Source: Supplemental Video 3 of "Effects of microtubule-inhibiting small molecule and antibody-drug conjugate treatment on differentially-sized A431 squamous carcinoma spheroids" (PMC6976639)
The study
The authors grow human A431 squamous carcinoma cells as spheroids in round-bottom ultra-low attachment plates, treat them with microtubule inhibitors and follow spheroid size by live imaging. The drugs are MMAE, a permeable small molecule, and 033-F, an anti-EGFR antibody carrying a non-cleavable auristatin payload.

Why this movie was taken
It follows one spheroid through treatment. Most likely it was seeded at 800 cells, grown for 9 days, then kept in 64 nM 033-F; the file itself does not name the drug, dose or seeding number, so these are not certain. Single panel: phase contrast (grey) overlaid with red fluorescence from mKate2, a nuclear protein stably expressed by the cells. Incucyte Zoom images, about one per hour; the printed clock runs from day 0 (start of treatment) to day 14. Scale bar 300 µm; field 1.53 x 1.16 mm.

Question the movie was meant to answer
How do the size, outline and red signal of the spheroid change during treatment, if at all, and where and when?

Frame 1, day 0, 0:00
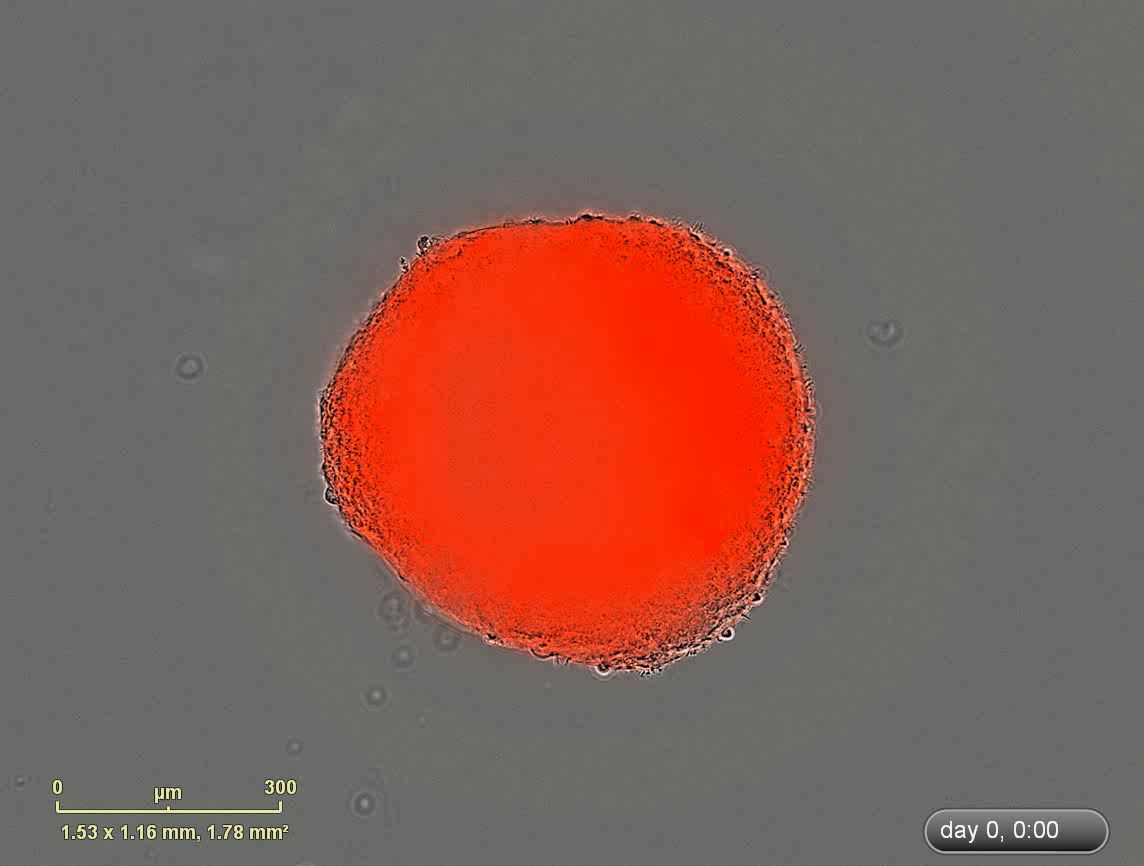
This spheroid is a packed ball of A431 squamous carcinoma cells, held together by cell-cell adhesion because the well gives them nothing to attach to. Oxygen and nutrients enter only from the surface, so in spheroids this large, division is usually concentrated in an outer rim, while deeper cells slow down and may die.

The experiment tests what happens when dividing cells lose working microtubules. A431 cells carry very high levels of EGFR. If the drug is 033-F, as is likely, cells should bind and internalise it, then degrade the antibody in lysosomes to free the auristatin, which blocks spindle assembly. Abundant receptor in the outer layers may trap the antibody and slow its penetration, so the rim would probably respond first.

At day 0 the spheroid is intact and compact, about 660 by 615 µm, with a nearly continuous outline. Small, rounded cells or blebs cling to the edge and a few bodies lie free nearby, so it was already shedding a little before any drug effect. mKate2 is strong throughout, as expected for densely packed, expressing nuclei, but the display is near saturation and light from many layers overlaps, so a necrotic core can be neither seen nor excluded.

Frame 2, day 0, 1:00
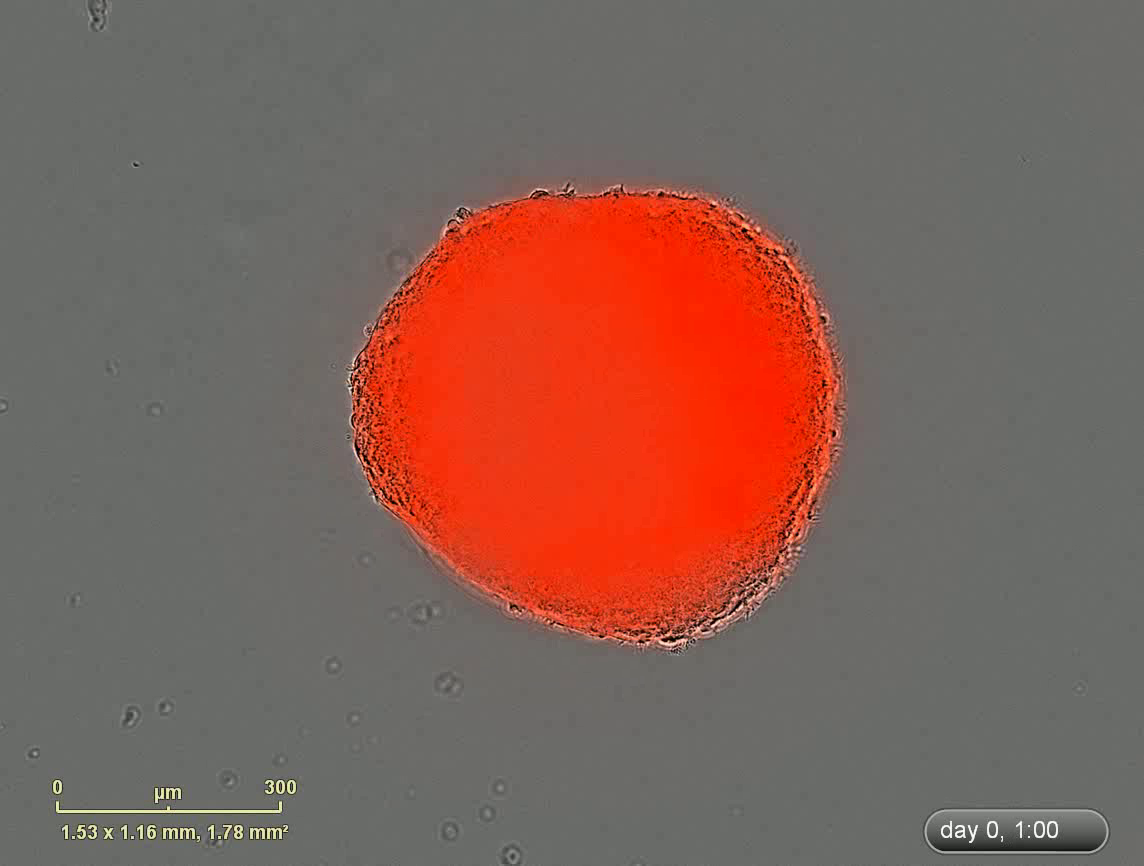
The spheroid shows no measurable response after one hour. It still spans about 655 by 620 µm, keeps the same flattened flank and the same small cluster of rounded bodies on its edge, and its mKate2 signal remains near saturation throughout. The whole ball has shifted by roughly 50 µm without deforming, and the loose bodies around it are redistributed. This fits an unattached aggregate carried by fluid movement or plate handling, not cell migration, and the bodies now visible cannot be counted as newly shed cells.

A lack of change is expected this early. If the drug is 033-F, antibody is probably still binding EGFR on the outermost cells and beginning to be internalised, with little payload yet freed by lysosomes. Even then, an auristatin mainly harms cells as they enter mitosis, and only a small fraction would do so within an hour. None of these steps is visible here, so this frame serves as a second baseline.

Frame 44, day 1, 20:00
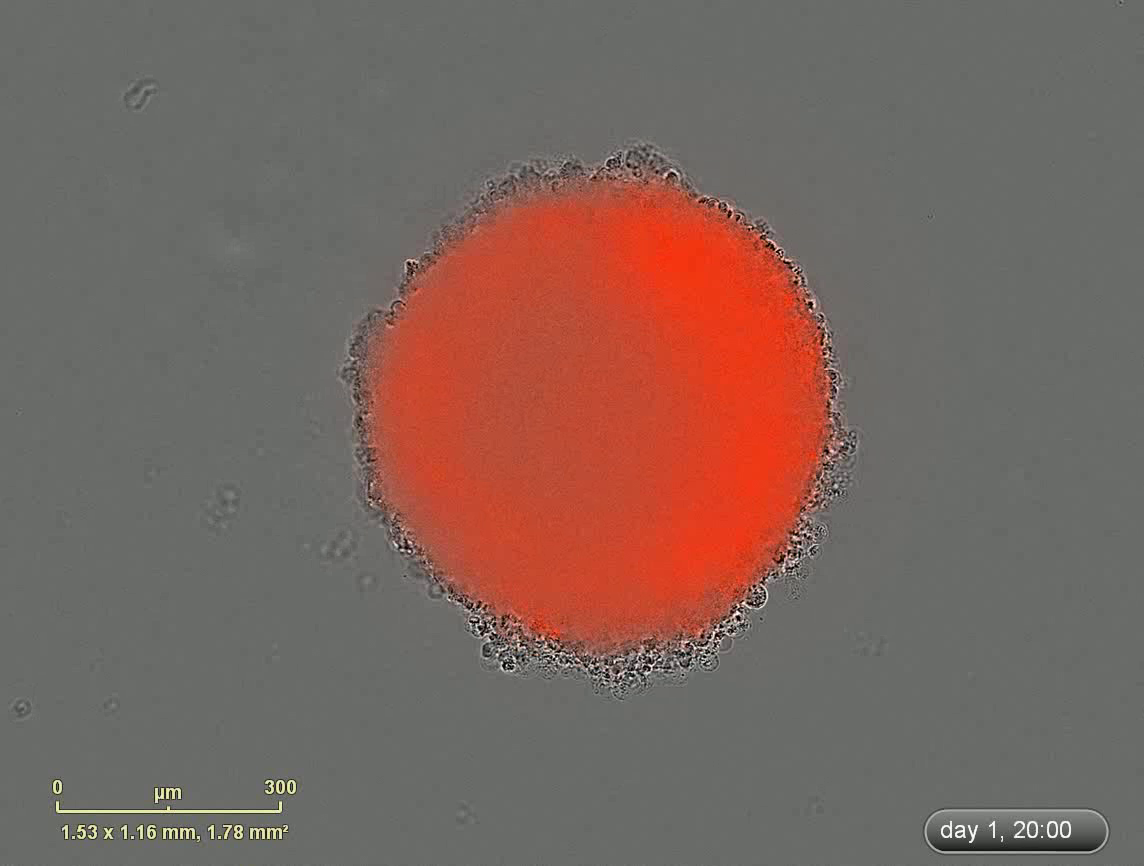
The spheroid's outer layer is coming apart while the bulk stays cohesive. Rounded cells bead the surface by about 8 hours, form a nearly continuous fringe by 15 hours, then pile into clumps, so the edge responds first, as predicted. Microtubule loss probably arrests dividing rim cells as rounded mitotic cells that grip their neighbours poorly, and many may then die. Most of the fringe has little visible mKate2, which fits dying cells leaking or degrading it, but phase contrast cannot separate arrested from dead cells.

The mKate2-bright body first gains about 6% in projected area, to a mean 634 µm across at about 15-17 hours, as its flat flank fills out. It then shrinks, back to about 612 µm. Division or rounding therefore wins at first and loss at the rim overtakes it during day 1. In a companion movie from the same study (treatment not named), a spheroid of similar size instead gains over a third in area in this time and keeps a smooth edge.

mKate2 fades from the start, by roughly a third at both centre and rim, leaving a brighter crescent on one flank. Deep cells may be failing, but the companion spheroid's centre also dims as it grows, so that alone is not a drug effect. The dimming rim is more telling, because there it does not dim. A necrotic core is not established.

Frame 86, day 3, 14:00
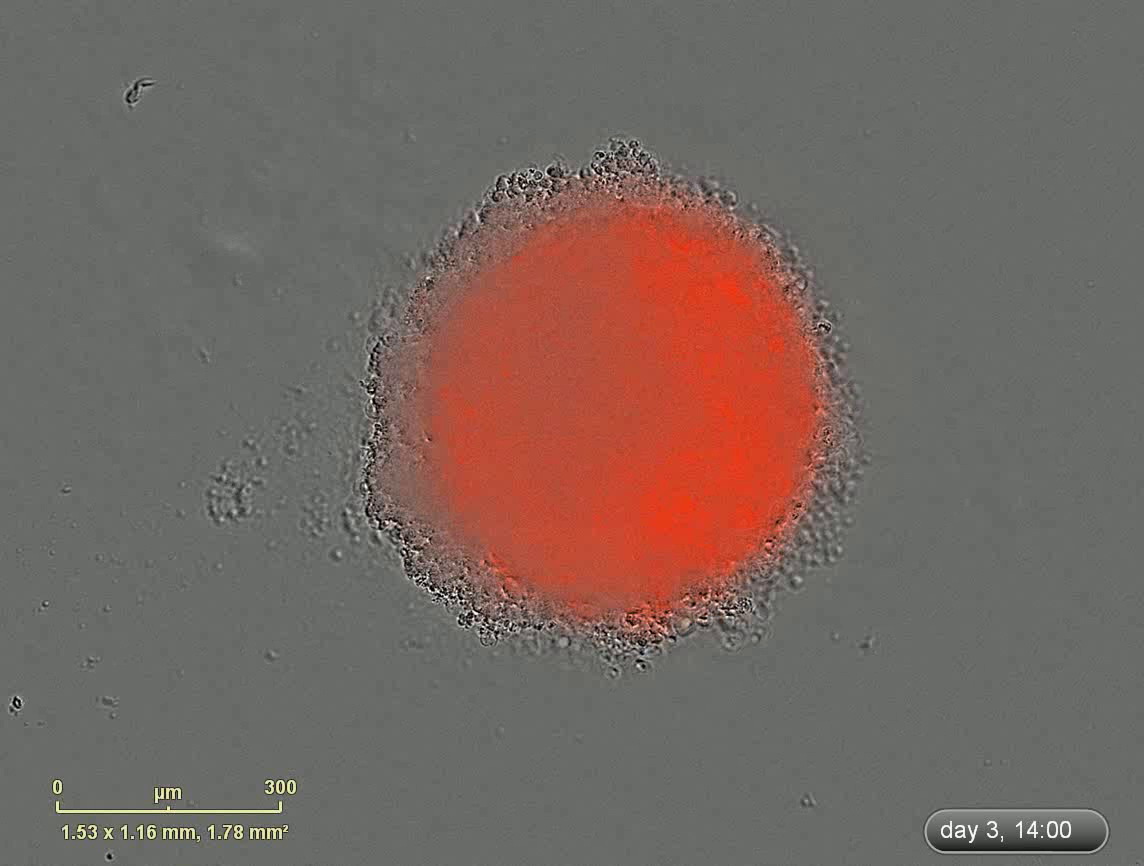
The spheroid is now losing ground from the outside in: its outer cells have become a loose, dim shell around a smaller, still cohesive body. The mKate2-bright part has shrunk from a mean of about 612 to 550 µm across, roughly a fifth of its projected area, while the outline including the shell remains about as wide. The shell reaches some 80 µm on the flank opposite the bright crescent, several cells deep, so damage there has passed the outermost layer. Outer cells probably die after failed mitosis and lose mKate2, then stay in place because nothing washes them away. Deeper cells may then enter division or receive more drug; neither is visible.

The body narrows steadily, by about 30-35 µm in diameter per day, so the radius recedes by roughly one cell diameter a day rather than in a burst. The focus shifts at day 2, 11:00, so the sudden graininess and fine debris are not a dated burst of death. The bright flank has dimmed and become patchy, probably through patchy nuclear loss, while the centre changes little, still leaving a necrotic core unproven.

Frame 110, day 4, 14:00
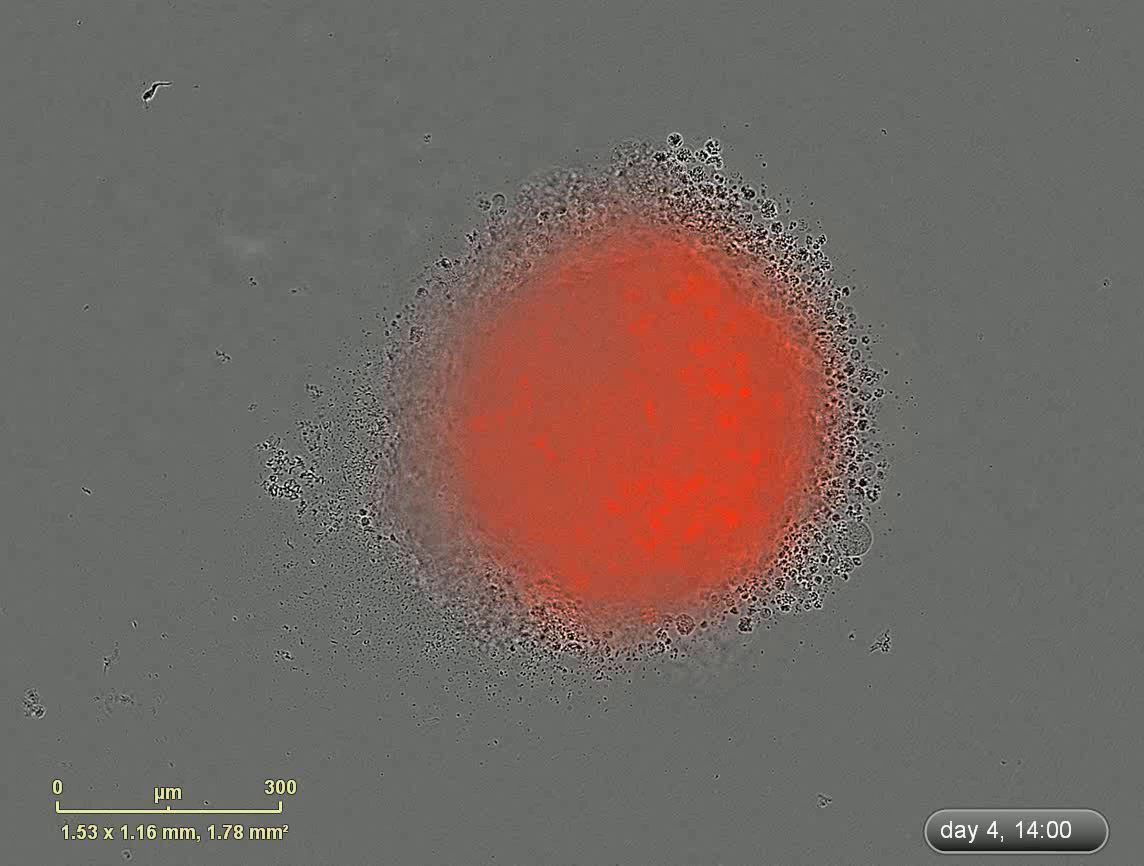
The spheroid keeps eroding from outside in, and the dead-looking shell now surrounds all of it. The mKate2-bright body shrinks gradually from a mean of about 550 to 515 µm across, roughly 12% of its projected area, while the overall outline barely changes. Peripheral tissue is therefore mostly losing nuclear signal and loosening in place. The shell has also thickened on the formerly bright flank, to about 80 µm, so the damage is no longer mainly one-sided.

Shell cells there have separated into rounded, granular bodies, and by day 4, 10:00 one has ballooned to about 45 µm. That fits membrane swelling in a dying cell, or a giant cell that left mitosis without dividing; phase contrast cannot decide. A focus change early in the interval sharpens the fine debris, so its amount is not a measure of new death.

mKate2 on the bright flank breaks into scattered, nucleus-sized spots over a dimmer haze. These are probably surviving or condensed nuclei among cells that have lost the reporter, which supports patchy loss.

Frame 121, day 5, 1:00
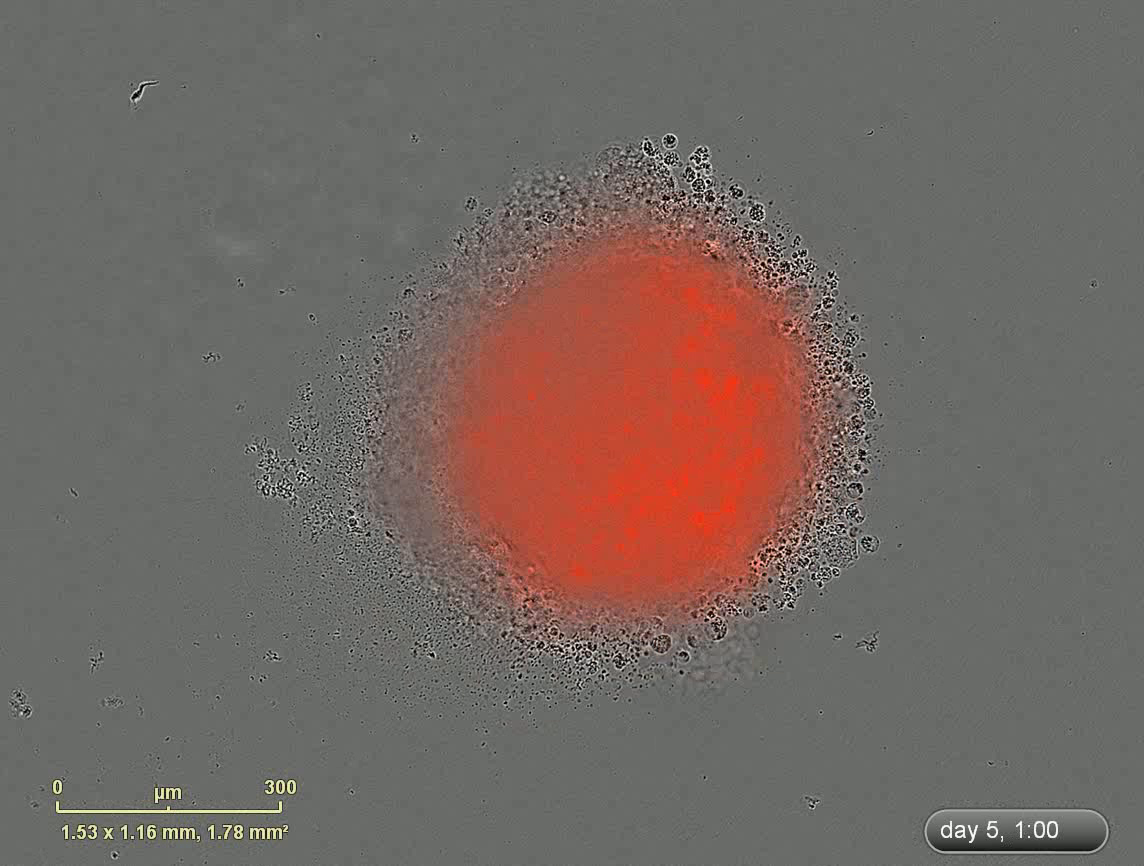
The spheroid goes on eroding at about its earlier pace over these 11 hours: a cohesive, mKate2-positive body persists inside a ring of dead-looking cells that still cling on. The body narrows from a mean of about 515 to 500 µm across, some 5-6% of its projected area, which is close to what the previous day's pace predicts. The loss is small but follows a steady trend, so the rim has not paused; freshly exposed cells are probably failing in turn. Broadening and dimming at 15:00-17:00, 19:00-21:00 and just after midnight is lost focus, since the sharp outline and spotted nuclei return afterwards.

One shell cell also changes. The ballooned cell on the formerly bright flank has a pale interior at 14:00, but is coarsely granular by 18:00 and remains so. Its contents are probably breaking up or vacuolating, which favours a dying cell, though a giant cell that slipped out of mitosis could also end this way. mKate2 stays patchy on that flank, so nuclear reporter persists there, but it does not prove those cells are alive.

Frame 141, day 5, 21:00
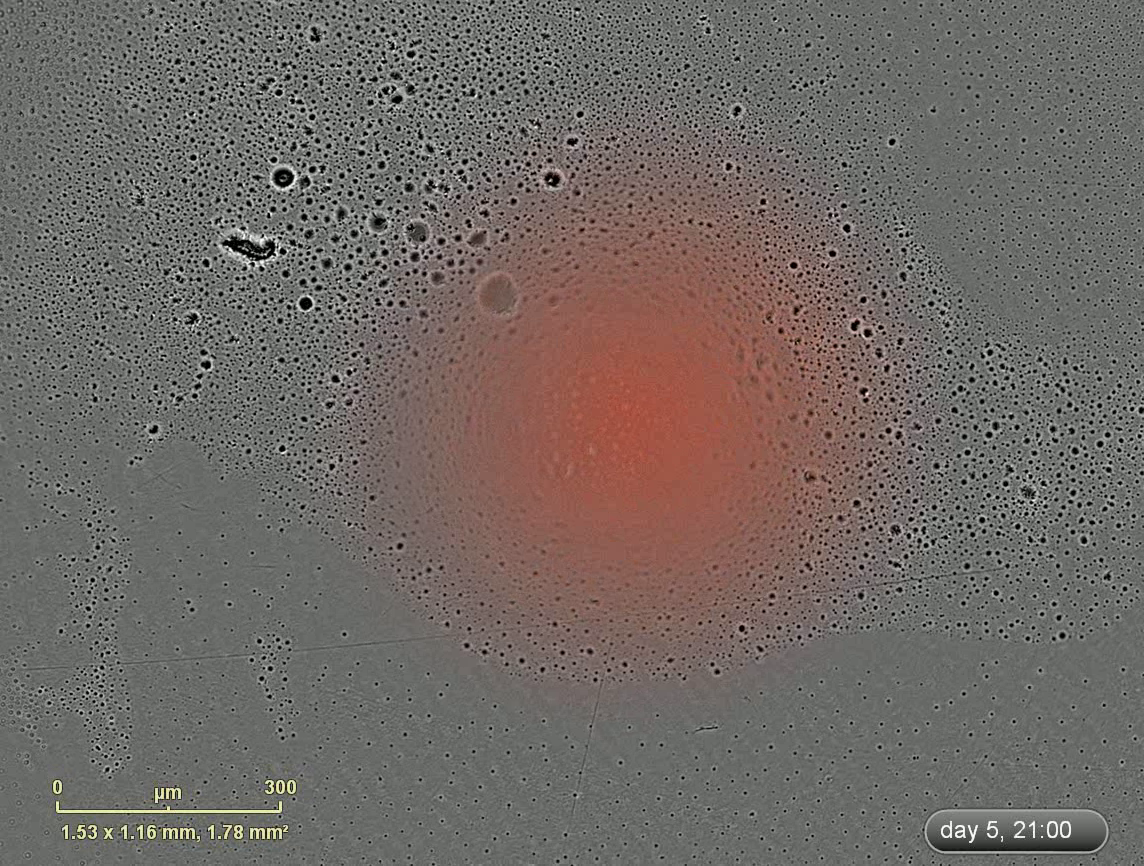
The spheroid stays cohesive and keeps shrinking slowly through the readable hours. By 14:00-16:00 its mKate2-positive body is about 485 µm across, some 5-6% less area than at 1:00 and about 11% less than a day earlier. That is only slightly below the pace of days 2-4, so dividing or drug-exposed cells probably continue to fail at the rim as each layer is lost. The granular shell still clings to the body, and nucleus-sized spots persist on the formerly bright flank.

From 17:00 the cells cannot be assessed. The focus is probably on the plate plastic, since scratches are sharp and nearly static droplets, most likely condensation, cover the whole field, so they are not cells released by a burst. The dim mKate2 haze, some 750 µm wide, is the defocused spheroid, not growth, dispersal or sudden reporter loss. Compared with similarly defocused frames on day 4, 15:00, the haze carries about 17% less total mKate2 by 21:00. This supports gradual reporter loss continuing out of focus, with a substantial mass still in place.

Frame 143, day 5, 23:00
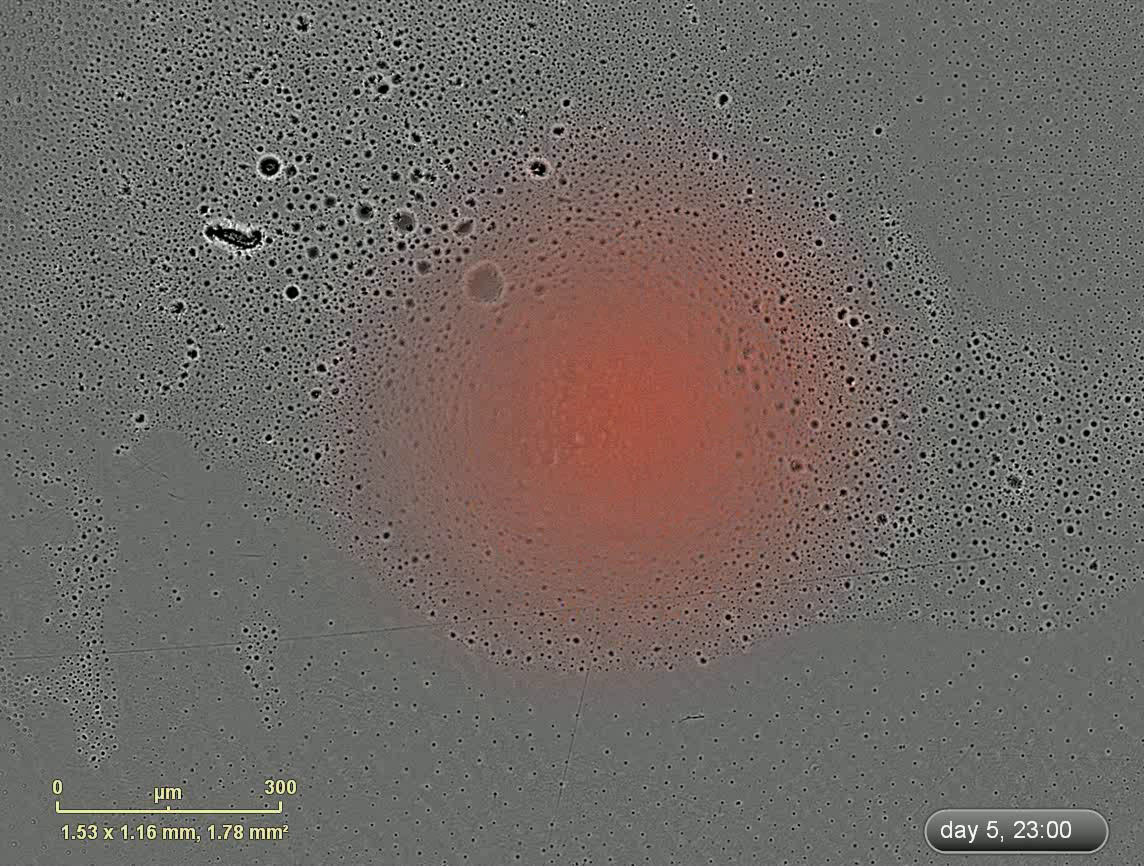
The spheroid has held together through the unreadable period, and its inner body has gone on shrinking slowly. When the cells return briefly to focus at 22:00, the mKate2-positive body is about 480 µm across, a few per cent smaller in area than that afternoon. It has lost about 13% of its area since day 4, 14:00, when the previous day's pace would have removed roughly 16%. The rim is therefore still receding, perhaps a little more slowly than on days 2-4. Dead outer cells expose the next layer to oxygen, nutrients and perhaps drug, which could sustain such steady loss, though none of this is visible.

The granular shell still clings all round, and the ballooned cell remains on its flank, about 40 µm wide and coarsely granular, so it has not burst or detached. mKate2 persists in bright patches, mostly on that flank and the adjacent edge; these are probably clusters of surviving or condensed nuclei, but not proof of living cells.

By 23:00 focus is back on the plate, so the haze and droplets report no new visible change in the cells.

